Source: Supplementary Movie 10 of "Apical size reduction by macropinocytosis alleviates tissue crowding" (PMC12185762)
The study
The authors film the surface epithelium of living, anaesthetised Xenopus embryos and ask how its cells respond to crowding, during development or when the tissue is pressed from outside.

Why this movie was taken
It belongs to the external compression experiments. An embryo is compressed, most likely under a coverslip that flattens rounded parts such as the belly (the caption says only "compressed"). No drug is mentioned in the caption. Embryos were injected with mRNA at the two- or four-cell stage. Lifeact fused to a fluorescent protein labels filamentous actin; fluorescent E-cadherin marks cell-cell junctions and so outlines the cells. It is a confocal movie with three panels of the same field: left, merge (Lifeact cyan, E-cadherin red); middle, Lifeact alone in grey; right, E-cadherin alone in grey. One frame every 3 min, printed clock 0 to 78 min; the exact delay between compression and 0 min is not stated. Red asterisks are the authors' marks on cells of interest. No scale bar is visible in the frames checked.

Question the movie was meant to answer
What do the epithelial cells, their actin and their outlines do over time while the tissue is compressed?

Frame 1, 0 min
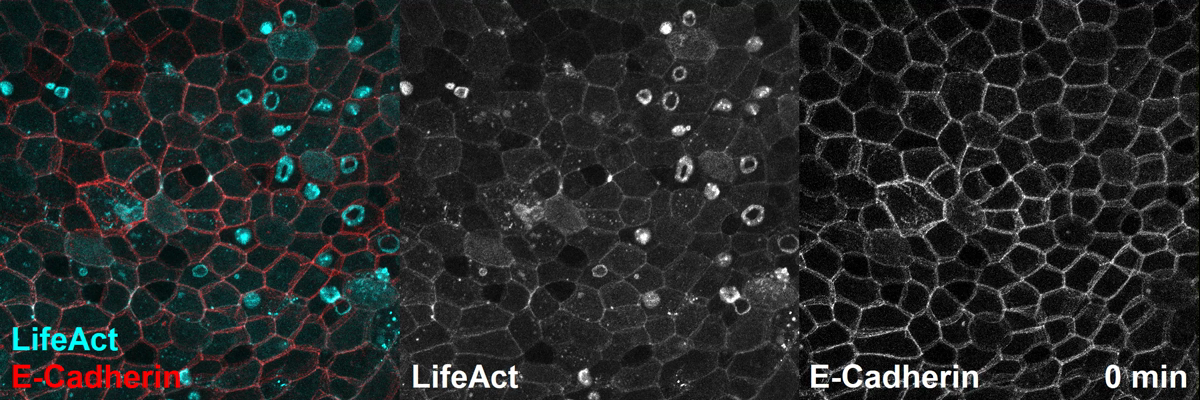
The system is the embryonic Xenopus epidermis, a continuous sheet whose cells are joined by E-cadherin and mechanically supported by actin at their junctions and beneath their apical surfaces. In this skin, mucus-secreting goblet cells are normally interspersed with multiciliated cells, ionocytes and small secretory cells. Compression tests how the sheet copes when its cells are squeezed: they might contract, rearrange, extrude or internalise surface membrane, and most of these would require actin remodelling.

At clock zero the sheet is intact, with E-cadherin tracing closed polygons of varied size and no visible gaps. Most cells carry modest junctional Lifeact, but many, especially on one side of the field, also contain intense actin rings or compact patches much smaller than a cell. These lack obvious matching E-cadherin outlines, so they are probably structures within single cells, such as actin cups or coats around large endocytic vesicles; emerging apices of intercalating cells remain an alternative. A few cells have diffuse, textured apical Lifeact, perhaps a denser cortical meshwork or another cell type, and one central cell holds coarse actin clumps. Dark cells may simply have received less mRNA. Because compression preceded this frame by an unknown delay, the actin structures may already be a response, and this is not a proven resting baseline.

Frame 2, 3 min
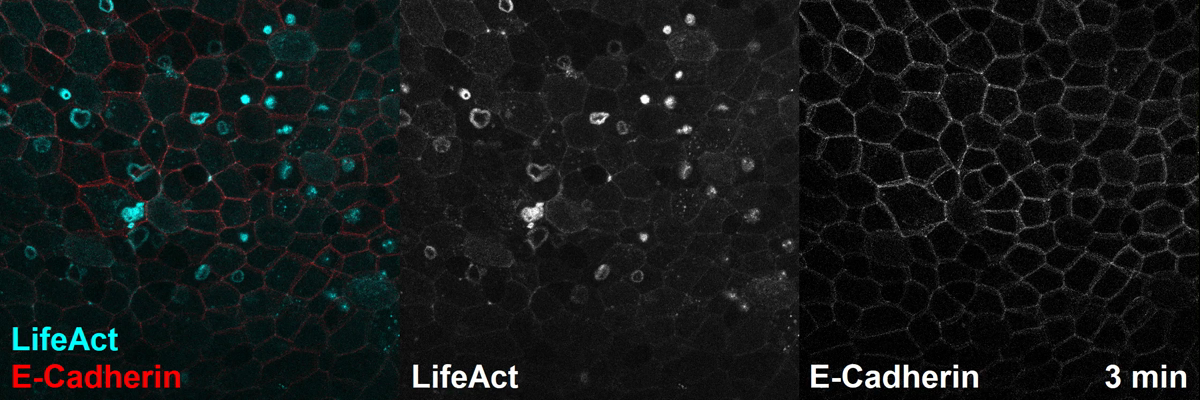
The epidermal cells are building and dismantling the actin rings within minutes, while the epithelial sheet itself stays put. In one group of neighbouring cells, several wide Lifeact rings have lost their open centres and become smaller, granular patches in the same cells. Elsewhere, including near the central cell, cells that had no large ring now hold bright, irregular ones, and the central cell's coarse actin has condensed into a brighter mass. The E-cadherin outlines keep their neighbours and show no clear shrinkage, so these cells are neither extruding nor rearranging.

Such rapid turnover makes emerging apices of intercalating cells, my earlier alternative, unlikely for most rings. It fits macropinocytosis better: an actin-rich cup closes over apical membrane and fluid, then its coat disassembles, which could remove surface from crowded cells. Uptake itself is not visible here, though in uncompressed embryos from the same study similar rings close and leave fluorescent dextran inside the cell. Both labels are dimmer across the whole sheet in this one frame, with E-cadherin at about half its earlier signal and weakest in the lower half. This is probably a momentary loss of focus, so missing rings or fading there say little; rings that brightened did so despite it.

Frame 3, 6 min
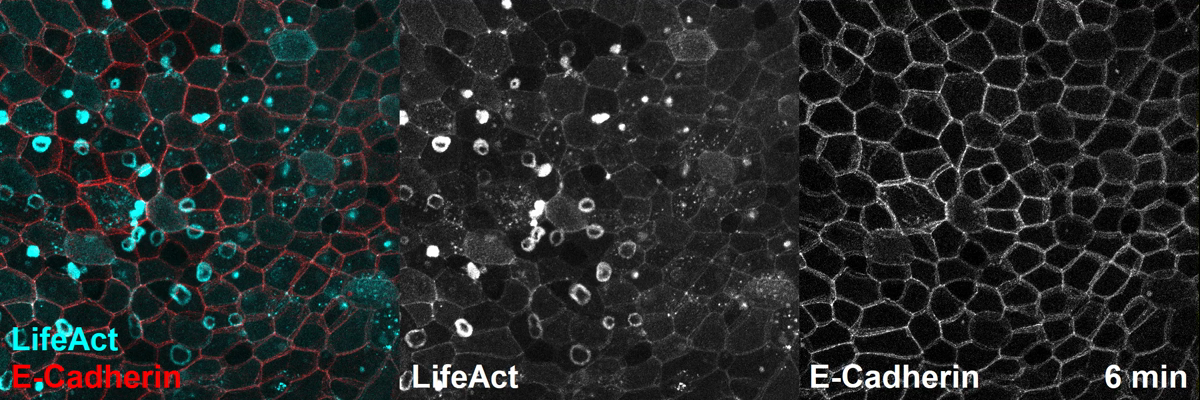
The epidermal cells are taking individual actin rings through a common sequence: a wide, faint ring brightens and tightens into a dense mass in about 3 min. The heart-shaped ring above the large central cell is now a compact oval at the same spot, and several neighbouring rings have filled in likewise. Cells nearby that lacked rings now hold open ones, while many compact patches in the earlier-active region have faded or shrunk to specks. The cells are therefore out of phase, with activity now concentrated around and below the central cell.

This order fits macropinocytic cups closing as branched actin assembles, perhaps with myosin tightening the rim, followed by coat disassembly; fluid or membrane uptake remains unseen. The central cell's actin mass has compacted against its junction and its surface is more speckled. Cell outlines and neighbours are retained, so no cell is visibly extruding. Sharper junctions in the lower field suggest a focus change, so some rings there may be newly in view.

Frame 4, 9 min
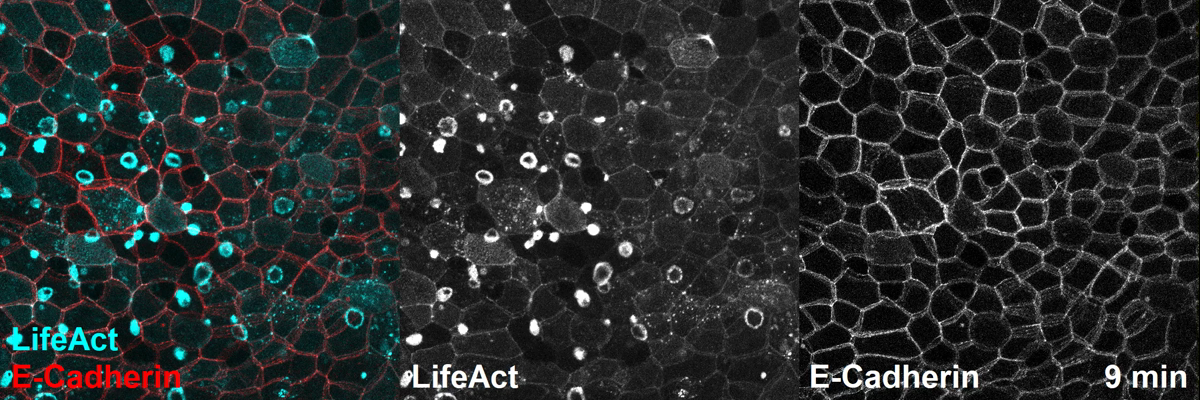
The epidermal cells are continuing the actin cycle, and its stages are now clearer. Above the speckled central cell, a barely visible ring has become a bright, still-open ring at the same spot, while brighter rings nearby have closed into dense patches. Patches that were already dense, including those along the central cell's junction, have shrunk. A full cycle therefore probably takes closer to 6–10 min, of which the closure step takes about 3 min, and some large rings remain open throughout this interval.

This fits a cup that assembles, closes and sheds its actin, with different cells starting at different times. The side of the field that was most active at 0 min had fallen almost silent by 6 min, although its junctions were back in view; a few rings are now reappearing there, in cells that held none at 0–3 min. Activity is therefore sweeping across the sheet and recruiting fresh cells behind it, rather than simply spreading outward. One densely textured cell carries a ring at its edge, and another has built a bright actin arc along part of its border, suggesting this cell type may also be competent. E-cadherin outlines are essentially unchanged (median apical area 99% of that at 0 min), so any membrane uptake has not measurably reduced apical area across the sheet.

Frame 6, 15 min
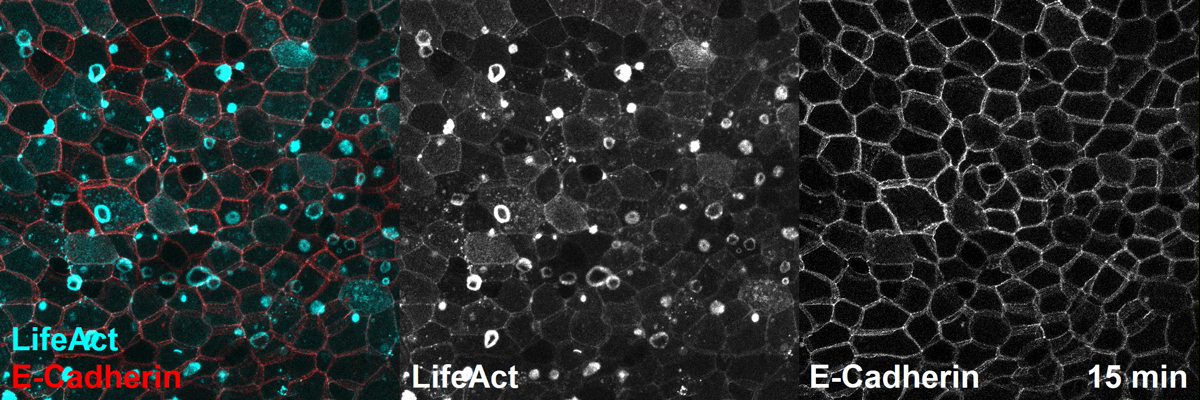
The epidermal cells keep closing and clearing actin rings, and at least one cell appears to be starting another round. The three open rings around the top of the speckled central cell at 9 min all condensed into dense patches by 12 min and were faint remnants by 15 min. Closure and most actin loss therefore fit within about 6 min, the short end of my estimate, though one patch beside the neighbouring smooth cell lingers and shrinks more slowly. Junctions stay in view there, so a focus shift is an unlikely cause.

The speckled cell, whose earlier actin mass had shrunk, went from small irregular patches at 12 min to a bright open ring within its apical surface. Probably a new patch of membrane is recruiting actin, as expected if macropinocytosis can be repeated while compression persists. The side that was active first is busy again, now mixing cells new to the process with some that held rings at 0–3 min.

The textured cell that carried a border arc at 9 min is changing as a whole: its apical Lifeact rises by about half relative to the rest of the sheet, a small ring replaces the arc at its edge, and its apical area falls by about a sixth. Other textured cells do not brighten, so its own cortex is probably gaining actin and contracting. Elsewhere cell neighbours and outlines are largely unchanged, and uptake itself remains unseen.

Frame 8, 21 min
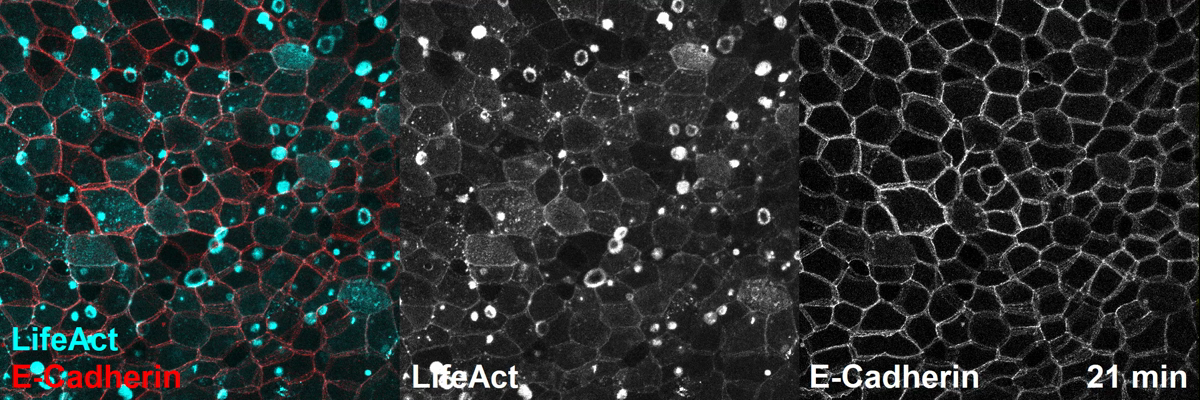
The epidermal cells are still cycling, and the speckled central cell has completed the second round that began at 15 min. Its open ring became a compact ball by 18 min and a small remnant by 21 min, so this cell can repeat the process while keeping its outline. Probably actin assembles around a new membrane cup each time, though uptake remains unseen. Across the sheet, large rings and patches are now about twice as numerous as at 0 min, the most so far.

On the side that was active first, two adjacent rings that were absent at 15 min had formed by 18 min and filled in by 21 min, while a third that was already open closed and shrank to a remnant. Elsewhere on that side, a pair of small rings has grown where only faint spots lay 3 min earlier. A bright actin wedge at one cell corner persists, which argues against focus drift as the main cause. Closure speed varies, however: one large ring below the smooth cell has now stayed open for at least 12 min and has thickened, perhaps because a wider cup takes longer to seal. The E-cadherin network keeps its neighbours, with no visible extrusion.

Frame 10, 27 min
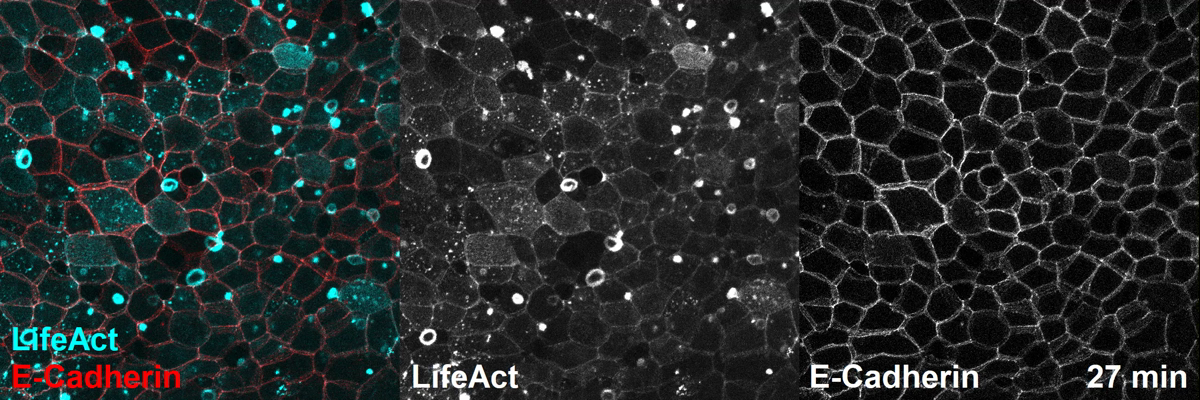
The epidermal cells are still cycling actin, but two tempos are now evident. The pair of small rings seen at 21 min had both closed by 24 min; by 27 min one was gone and the other was a shrunken patch. Two dense patches just below shrank over the same interval, one of them disappearing. In contrast, the wide ring below the smooth cell is still open, only slightly narrower, after at least 18 min, and the joined pair beside that cell has only partly condensed. My 6 min cycle therefore describes only the faster structures. Slow ones may be cups that stall before sealing, and width alone may not explain them.

New rounds continue: a ring absent at 21 min arose beside the smooth cell and brightened. In another cell, scattered specks gave way to two compact patches with no ring captured, perhaps a brief or different assembly route. Across the sheet, however, large structures have fallen from about 50 to 30, so this burst is subsiding. Over the same interval small Lifeact puncta have become about 1.5 times as numerous, mostly on the side away from the first activity. They may be leftover actin from closed cups, but no single origin is visible. Cell outlines and neighbours persist, so turnover remains intracellular, with uptake still unproven.

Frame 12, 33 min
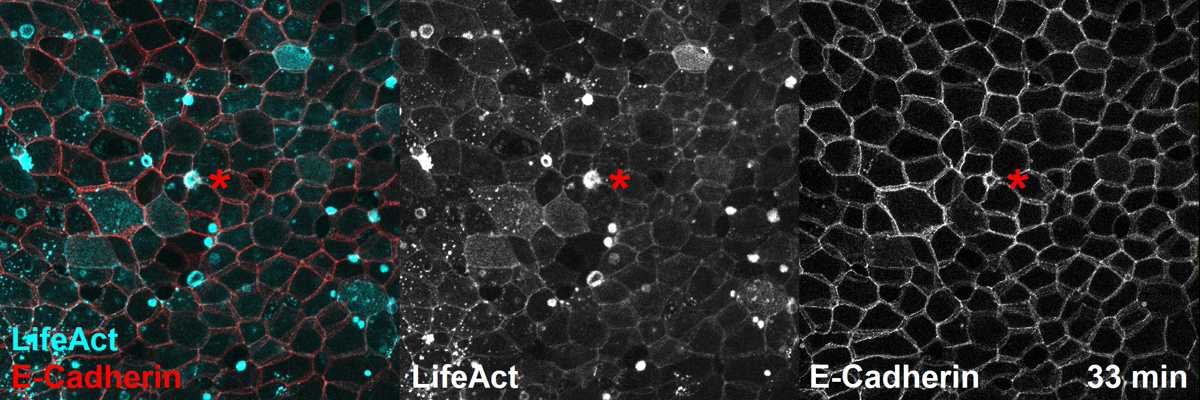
One epidermal cell, the asterisked one, is now losing its place at the surface, the first whole cell to do so here. At 27 min it was already round, with a Lifeact wedge at one corner that has been there since 0 min. By 30 min actin encircled its whole E-cadherin border, which had widened slightly. By 33 min that border had contracted to a small, bright ring about a third as wide, with neighbours drawn in and no visible gap. This fits purse-string contraction, probably actomyosin, during extrusion; in zebrafish embryonic skin, an actomyosin ring contracts as a damaged cell is extruded [PMC5665469]. The cell's interior is Lifeact-poor, so much of the ring may belong to better-labelled neighbours. Without depth information, inward ingression remains possible, and crowding as the trigger is a guess.

The smaller intracellular rings continue separately: the one beside this cell condensed by 30 min and was a faint remnant by 33 min, without its host cell collapsing. The slow ring below remains open after at least 24 min.

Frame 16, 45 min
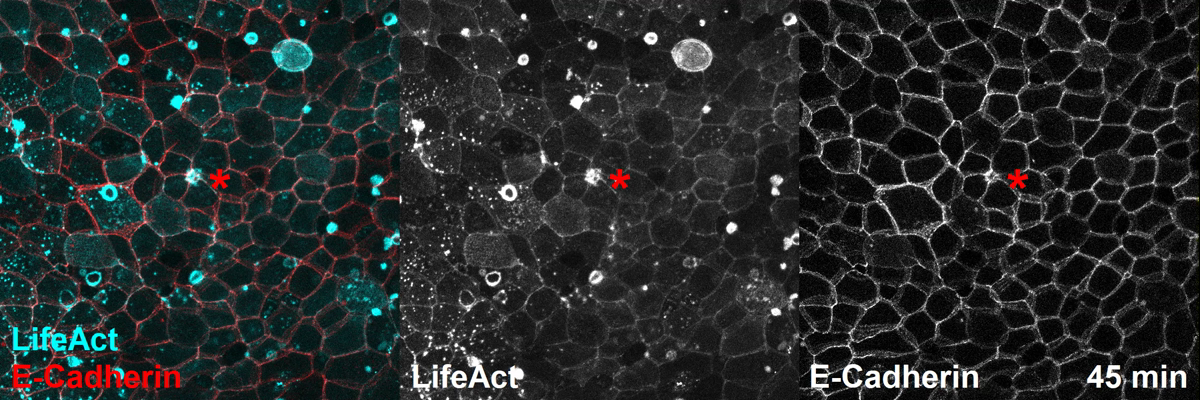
A second epidermal cell, the densely textured one far above the asterisk, has begun to round up. It has been losing apical area for most of the movie: by 42 min, still polygonal, it had little more than half the area it had at 6 min, while most other cells barely changed. At 45 min it is rounded and bordered by a bright Lifeact band, but its apical actin is no brighter than at 42 min, so the new actin is at the rim. The asterisked cell also gained an encircling actin border before collapsing, so this cell is probably entering extrusion after a long, slow contraction. Its dense apical actin suggests a multiciliated cell, which has such a network [PMC11942550]; these cells are extruded later in Xenopus development, either outward or inward [PMC10482390].

The asterisked cell's remnant persists as a compact actin and E-cadherin knot, with neighbours converging on it and no visible gap. The fast collapse has therefore given way to a slower phase, probably resolution of the last junctions; its depth remains unknown.

Intracellular cycling is near its lowest level across the sheet, but local restarts are visible. In the speckled cell, a ring absent at 39 min is open by 42 and thicker by 45; others arise below the rectangular textured cell. The slow ring has narrowed to a slit but remains open, after at least 36 min. Small puncta persist, mostly on the side of these cells.

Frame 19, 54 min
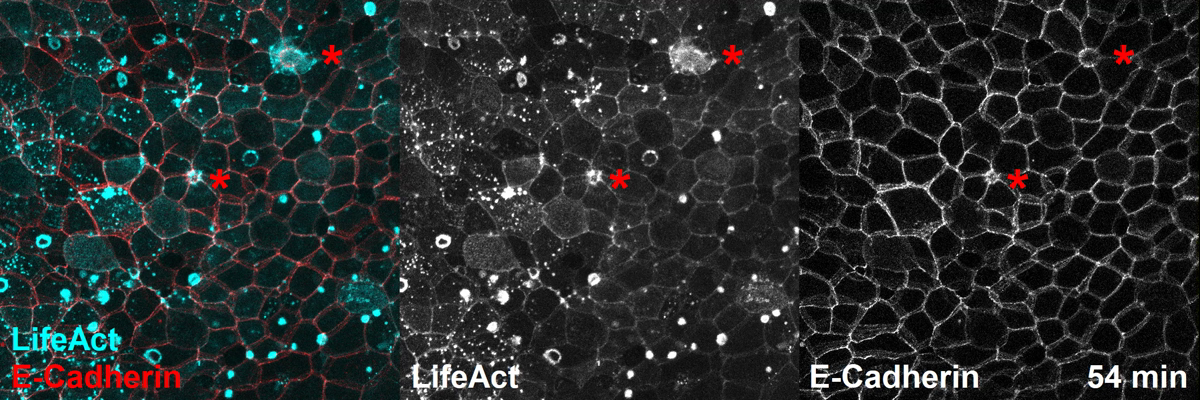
The second epidermal cell has followed the first: after rounding at 45 min, its E-cadherin border contracted within about 3 min to a small, bright ring with a dark centre, with neighbours converging and no visible gap. It then changed little through 54 min, repeating the fast-then-slow pattern and supporting my earlier suspicion of extrusion. The ring stays wider than the first cell's knot. Its bright Lifeact now forms a ragged halo well outside that ring. Because this cell was strongly labelled beforehand, the halo is probably its own body, displaced above or below the closing junctions and perhaps protruding or blebbing, though actin in neighbours could contribute. Depth is unresolved, so ingression is still possible. The first cell's knot persists.

Intracellular actin cycling has entered a second burst, with nearly twice as many large structures as at 45 min. The cluster below the rectangular textured cell thickened, then condensed to patches by 54 min, while a ring that appeared beside that cell by 51 min stays open. The slow ring below the smooth cell is only now filling, its slit still just visible after at least 45 min. In the speckled cell, the ring closed by 48 min, then shrank as bright puncta appeared around it. Puncta have also multiplied by about half across the sheet, mainly on this busy side. These might be post-closure fragments or vesicles, but their origin is not visible.

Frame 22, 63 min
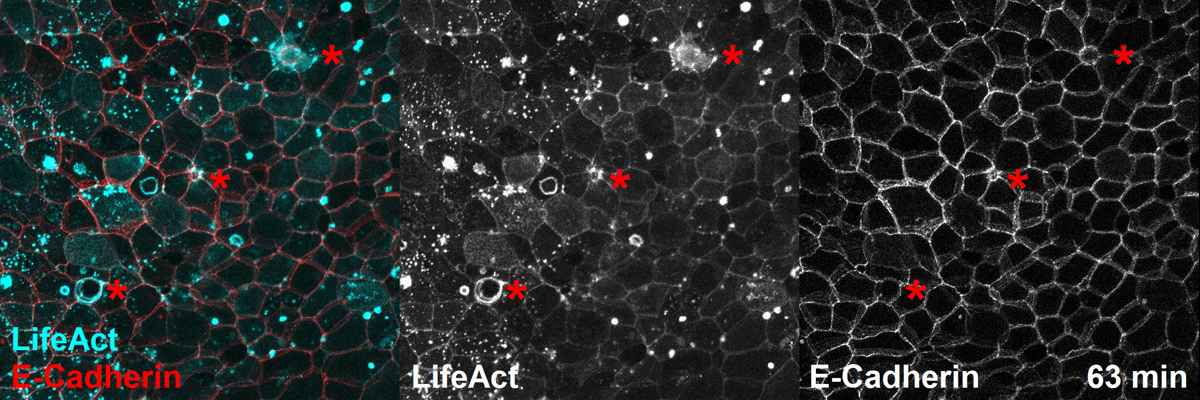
A third epidermal cell, just below the rectangular textured cell, has probably begun the sequence that removed the first two. At 60 min a small, Lifeact-poor profile lay there, outlined by E-cadherin; by 63 min that outline has rounded and widened by about two thirds in area, and a thick, partly doubled actin ring follows it. The first cell also widened as actin encircled it, just before its collapse. The ring is wider than nearly all the intracellular ones and has a spur reaching the adjoining junctions, as expected if actin has built up along a whole border, perhaps in both the cell and its neighbours. Because a cell outline matches the ring, an unusually large intracellular ring is unlikely. The first two remnants persist, the second still with its actin halo, so that late phase is prolonged.

Elsewhere, two rings absent at 54 min opened by 57 and filled in by 63, while a previously quiet cell beside the smooth cell formed one. Another ring closed at 57 min, then broke into clustered puncta by 60, supporting my guess that some puncta are post-closure fragments, probably of its actin coat. The slow ring finally filled at 57 min, shrank at 60 and was gone by 63, so it was delayed for at least 45 min rather than permanently stalled.

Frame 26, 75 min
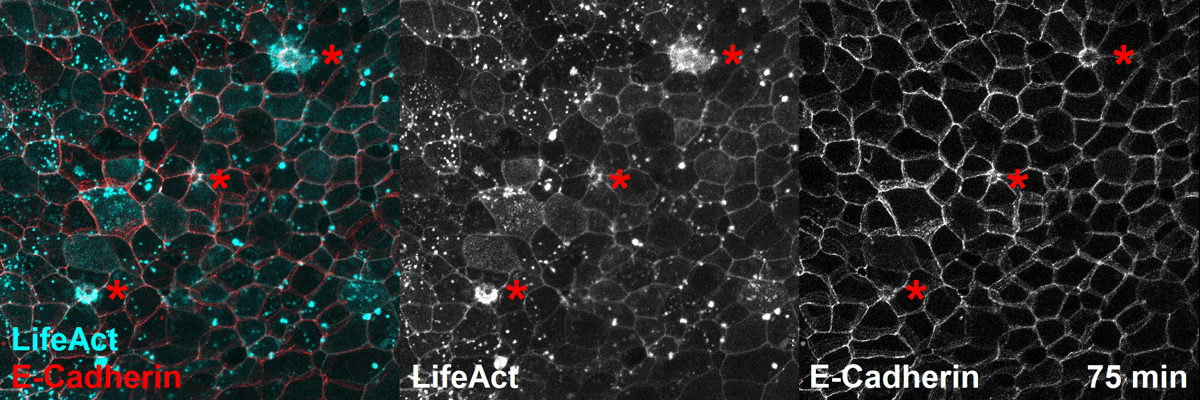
The third epidermal cell has completed the fast phase of leaving the surface. Its wide, partly doubled actin ring contracted to a small inner ring by 66 min, then became a bright, thick annulus by 69 min that persists at 75 min, thinner on the side facing the rectangular textured cell. Its E-cadherin outline contracted with it, falling to about a third of its 63 min area by 66 min and about a fifth by 75 min, with neighbouring junctions converging on a tiny remnant. This again fits purse-string closure followed by slow resolution, though depth remains unknown. Because this cell was Lifeact-poor beforehand, its new annulus suggests fresh actin assembly, in the cell or its neighbours, so actin halos need not simply be the displaced cell body. The first two remnants also persist.

The intracellular rings behave differently: the open one beside the smooth cell filled by 69 min, shrank by 72 and was in fragments by 75, while its host kept its outline. The small ring beside the third cell closed and vanished sooner. A few others opened and filled elsewhere, but large structures have declined again and small puncta are at their most numerous. The sheet therefore combines repeated actin cycling with occasional cell loss from its surface, without visible gaps.

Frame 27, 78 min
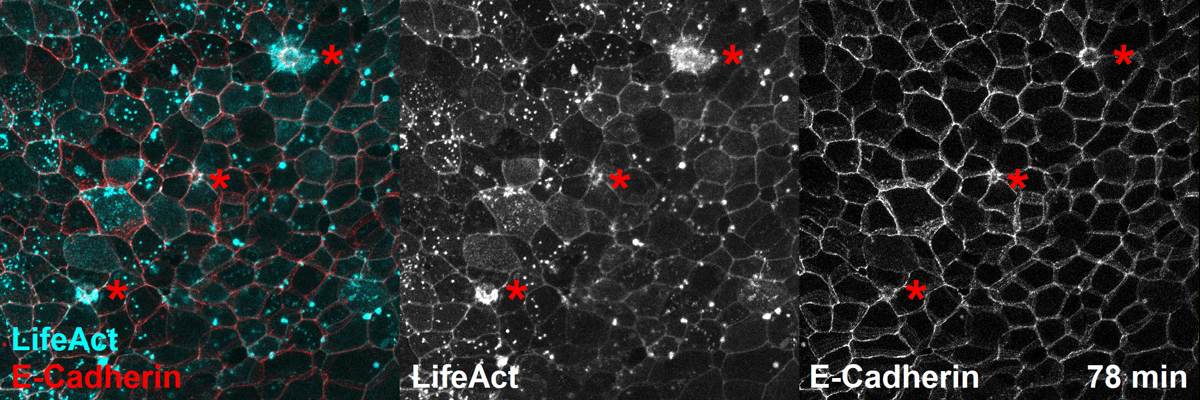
The three departing epidermal cells remain in slow late closure, and none finishes before the last printed time. The third cell's annulus is as lopsided as it was at 75 min: Lifeact is dense along its lower side but thinner and ragged on the side facing the rectangular textured cell. Actin is therefore probably held unevenly around the closing site, with no measurable shift in this last interval. The second cell still has the small E-cadherin ring with a dark centre that formed in its collapse, its size almost unchanged for nearly 30 min, so it probably keeps a small apex or unresolved junctions. Whether these cells are leaving outward or inward remains unknown.

Intracellular actin disassembly continues on its faster clock: the fragments beside the smooth cell shrank further, and a compact patch to the right of the third cell dimmed into a diffuse cloud, while their hosts kept their outlines. Surrounding cells also kept their neighbours, so the sheet stays sealed as far as E-cadherin shows. Without an uncompressed control, compression as the cause remains an inference.

